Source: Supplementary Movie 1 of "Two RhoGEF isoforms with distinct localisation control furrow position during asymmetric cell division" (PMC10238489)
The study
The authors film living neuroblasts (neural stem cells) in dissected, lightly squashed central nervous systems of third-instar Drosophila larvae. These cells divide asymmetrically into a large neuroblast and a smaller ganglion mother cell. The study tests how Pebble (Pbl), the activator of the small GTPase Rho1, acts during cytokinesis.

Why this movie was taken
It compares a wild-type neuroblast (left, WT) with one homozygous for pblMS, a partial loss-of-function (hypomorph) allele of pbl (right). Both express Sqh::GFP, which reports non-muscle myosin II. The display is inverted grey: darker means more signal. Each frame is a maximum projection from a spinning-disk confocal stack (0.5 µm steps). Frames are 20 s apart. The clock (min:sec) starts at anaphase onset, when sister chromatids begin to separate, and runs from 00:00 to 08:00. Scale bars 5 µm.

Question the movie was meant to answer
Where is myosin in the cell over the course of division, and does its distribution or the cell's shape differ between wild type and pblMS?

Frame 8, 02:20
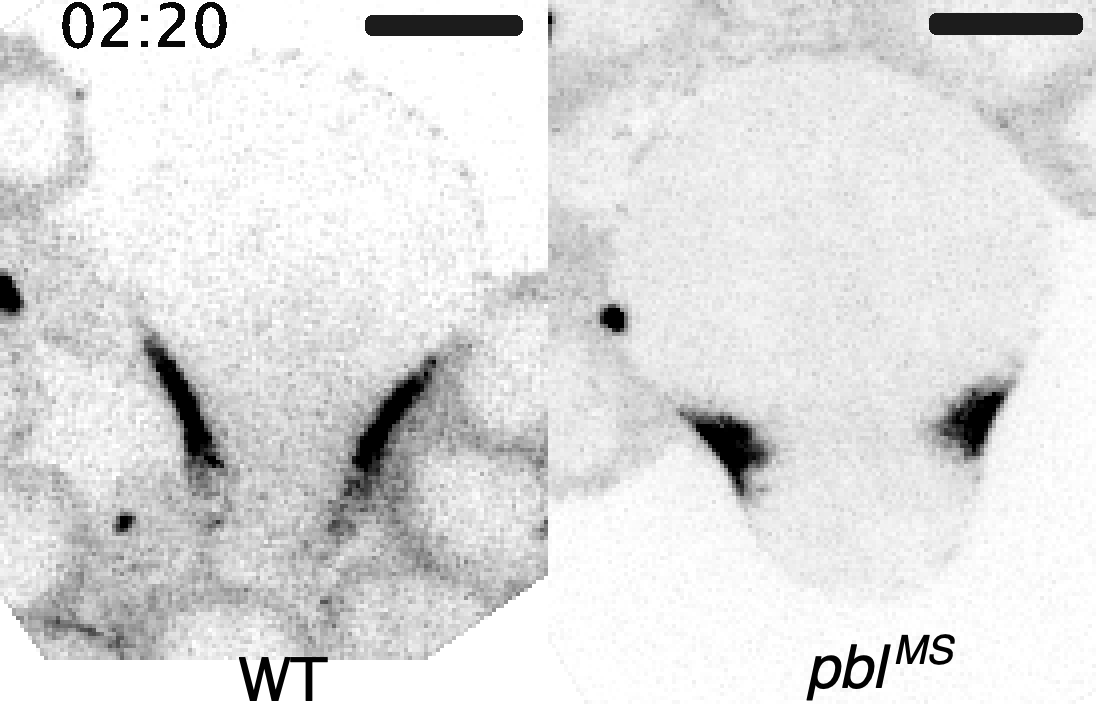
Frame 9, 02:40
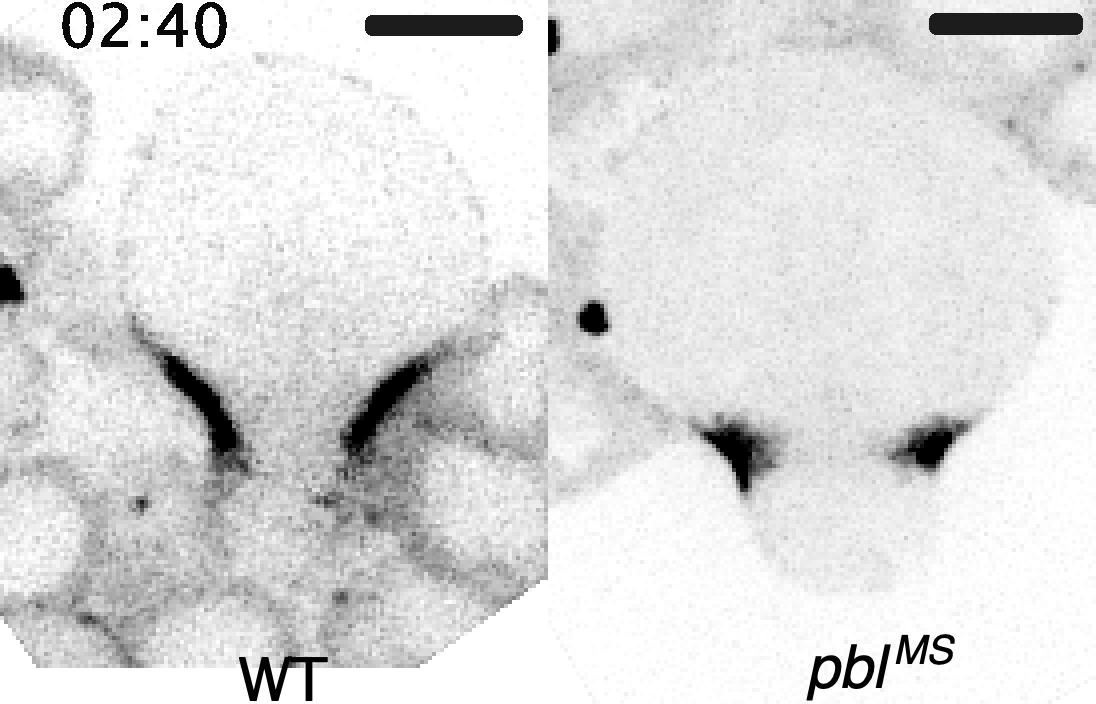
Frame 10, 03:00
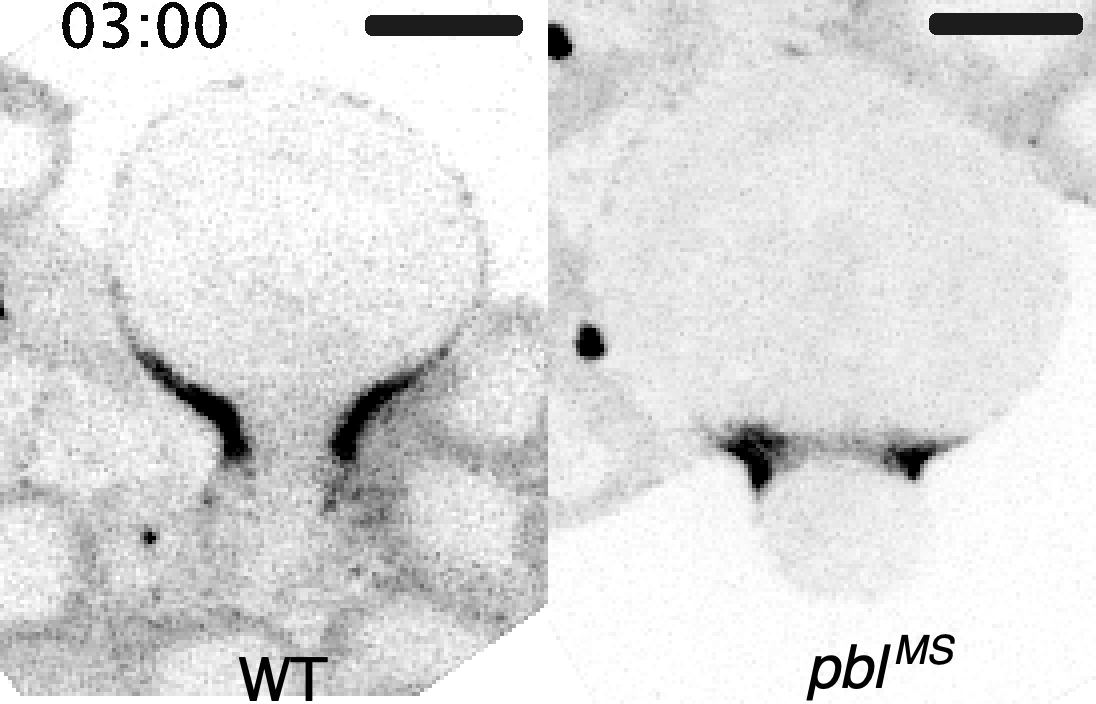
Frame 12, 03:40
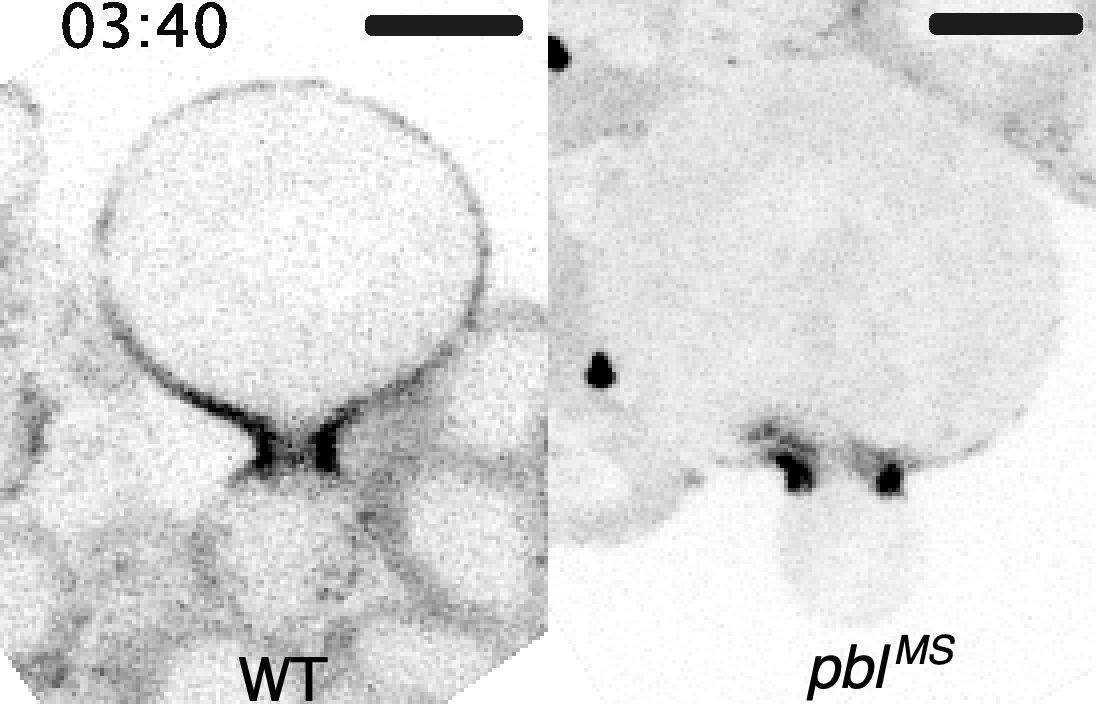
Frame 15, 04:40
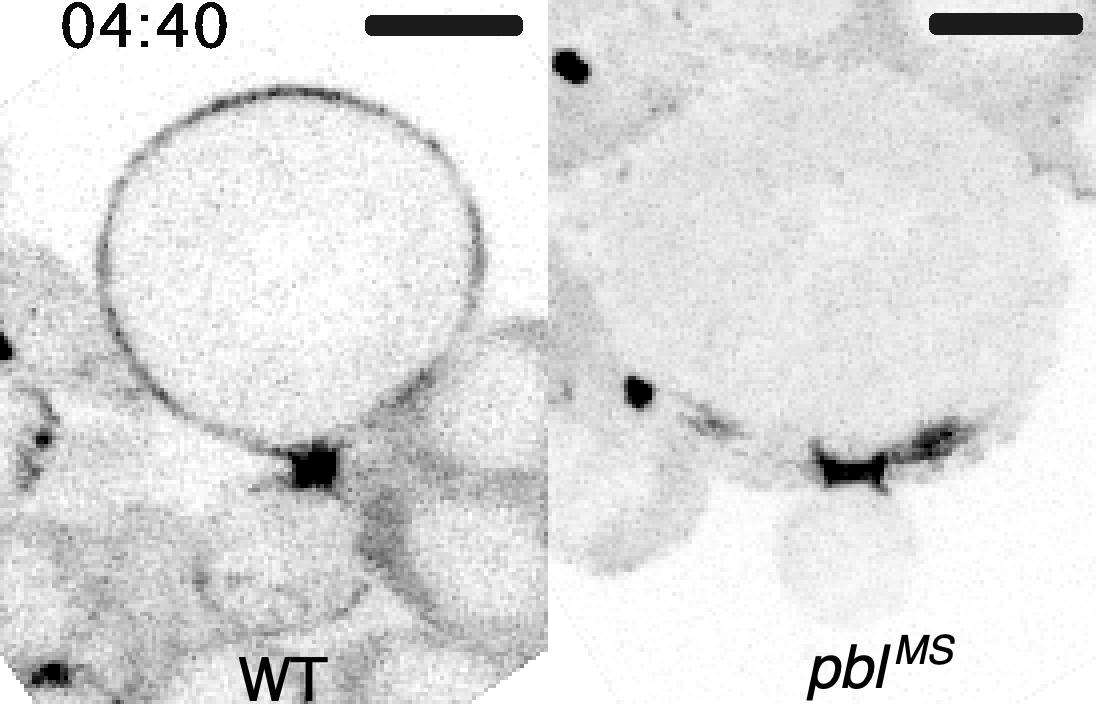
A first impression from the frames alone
The pblMS bud appears to lose volume before its neck closes, leaving an unusually small daughter. Seen: the bud's projected width falls from nearly 6 µm around 03:00 to about 4.5 µm by 04:00 while its height changes little; it then stays constant once the neck is nearly shut. The dome is about 16 µm wide. The wild-type daughter looks around 5 µm wide beside a dome of about 12 µm, so the mutant pair seems more unequal. Inference: with the neck still open, pressure in the smaller compartment could push cytoplasm into a dome lacking renewed cortical myosin. Myosin return in wild type may resist such backflow and help fix daughter sizes. The notes recorded an earlier width loss but not this later shrinkage or its arrest near closure. Bud rounding, larger starting cell size and projection are confounders.

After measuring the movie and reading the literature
Mutant daughter bud shrinks and does not refill
In both measured fly neural stem cells lacking one form of a division regulator, the small daughter bud looked smaller by the time its neck narrowed and stayed small, while one comparison bud also shrank but then mostly refilled and another barely changed; only flat outlines were measured.

The decisive tests, 3D bud volume, tracers through the neck and many cells, cannot be run on these movies. What follows rests on outlines of four cells, one per genotype.

A dividing neuroblast pinches off a small ganglion mother cell (GMC). The first reader saw the pblMS bud narrow before its neck closed. It does: a fixed threshold gives 6.2-6.6 to 4.9-5.0 µm between 03:00 and 04:00, but a half-maximum measure gives only 5.26 to 4.74. Length below the ring does not fall. Revolving the outline below the ring plane gives 110 to about 65 µm3. Other measures are less kind: one automatic below-neck setting shows no loss, the bud later rises to 74 µm3, and its signal dips and recovers relative to the dome, as a change in thickness or focus might cause. The narrowing is therefore firmer than the volume loss.

The comparison cells narrow the claim. A Pbl-A cell, also lacking Pbl-B, goes from 117 to about 45 µm3, so lasting loss is seen in 2 of 2 such cells. A Movie 4 control stays near 155, though its outline is imprecise. The Pbl-A+B rescue loses 40% early, 154 to 93, just as pblMS does, but then refills to 116-133. Early shrinkage thus occurs in 3 of 4 cells, and what distinguishes the two cells without Pbl-B is the missing refill. Pbl-A and rescue domes look alike in width, so size alone is not a sufficient explanation for Pbl-A.

Net transfer of cytoplasm through the ring is the likeliest cause, at about even odds. Pressure as the driver and dome myosin as the brake are untested. Since both mutant daughter cortices lack myosin, the movie cannot single out the dome. Projection geometry and a sliding ring remain live rivals.

The endpoint is already in the paper: GMCs are small without Pbl-B, their size follows initial furrow position, and polar cortex mechanics is proposed to correct it. GMC area was measured only at the end, and following it was declined for the Pbl-B case. That a smaller daughter should tend to collapse into the larger is stated for Drosophila sensory precursors in PMC9928585, and a size-ruler role for myosin efflux was suggested in PMC5569077. What is left as new is a small time course. Fig. 5, which shows the Movie 4 control, was not opened as an image. Size-matched, membrane-labelled 3D series aligned by ring diameter would decide it.

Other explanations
1) Geometry only: rounding, thinning or z-movement with no volume loss, about 25%. For: half-maximum width falls only 10%, one below-neck setting shows no loss, bud signal dips and recovers, the stack is 7 µm deep. Against: the ring-plane ranges at f10 (90-123) and f13 (53-70) do not overlap, length does not compensate, and Pbl-A repeats it.
2) The ring slides along the cortex and cuts off a smaller cap (furrow-position reading of the paper), about 20% as a separate cause. For: final GMC size follows initial furrow position in pblMS (Fig. 1j). Against: length below the ring is constant. It overlaps with net transfer and this movie cannot separate them well.
3) All buds lose some volume as the ring closes: partly upheld, since the rescue loses 40% early. It does not explain the later refill or the flat control.
4) Water loss across the membrane: bud signal should rise and instead falls, but projection makes this a weak test.
5) Threshold halo: not the sole cause, as half-maximum widths also fall.

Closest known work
Nearest: PMC10238489 (source, opened in passages): same cells, small end GMCs without Pbl-B and a polar-mechanics hypothesis; it lacks bud size during ingression. PMC9928585 (opened in passages): Drosophila sensory precursor division; says by Laplace's law the smaller daughter would collapse into the bigger unless prevented, and plots pole volumes during cytokinesis; branched actin rather than Pbl-B is the safeguard. PMC5569077 (opened in passages): same group; suggests myosin efflux may act as a ruler of daughter size and stabilise shape; no volume measurement seen. PMC5680339 (opened in passages): earlier myosin flows and cortical expansion set neuroblast sibling asymmetry; no Pbl-B. Sedzinski 2011 is cited by PMC9928585 and was not opened. Left as new: only the time course, an early shrinkage shared with the rescue but without refilling in 2 of 2 cells lacking Pbl-B.

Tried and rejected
Automatic neck finding by width profile and by curvature gave unstable neck positions. A check volumes are nevertheless reported because one setting shows no loss. Threshold 240 fails on the faint pblMS bud. WT in Movie 1 was rejected because abutting cells hide the bud. Movie 4 control masks include background halo with wide ranges (for example 91-165 µm3 at f10), so a modest loss there could be missed. Pbl-A masks are noisy at f9 and f11-12 (36-40 µm3). Ring planes were placed by eye with genotype known. My first draft said controls hold volume below a 4.5 µm ring and both mutants do not; pblMS is in fact level below 4.1 µm, so that statement is withdrawn.

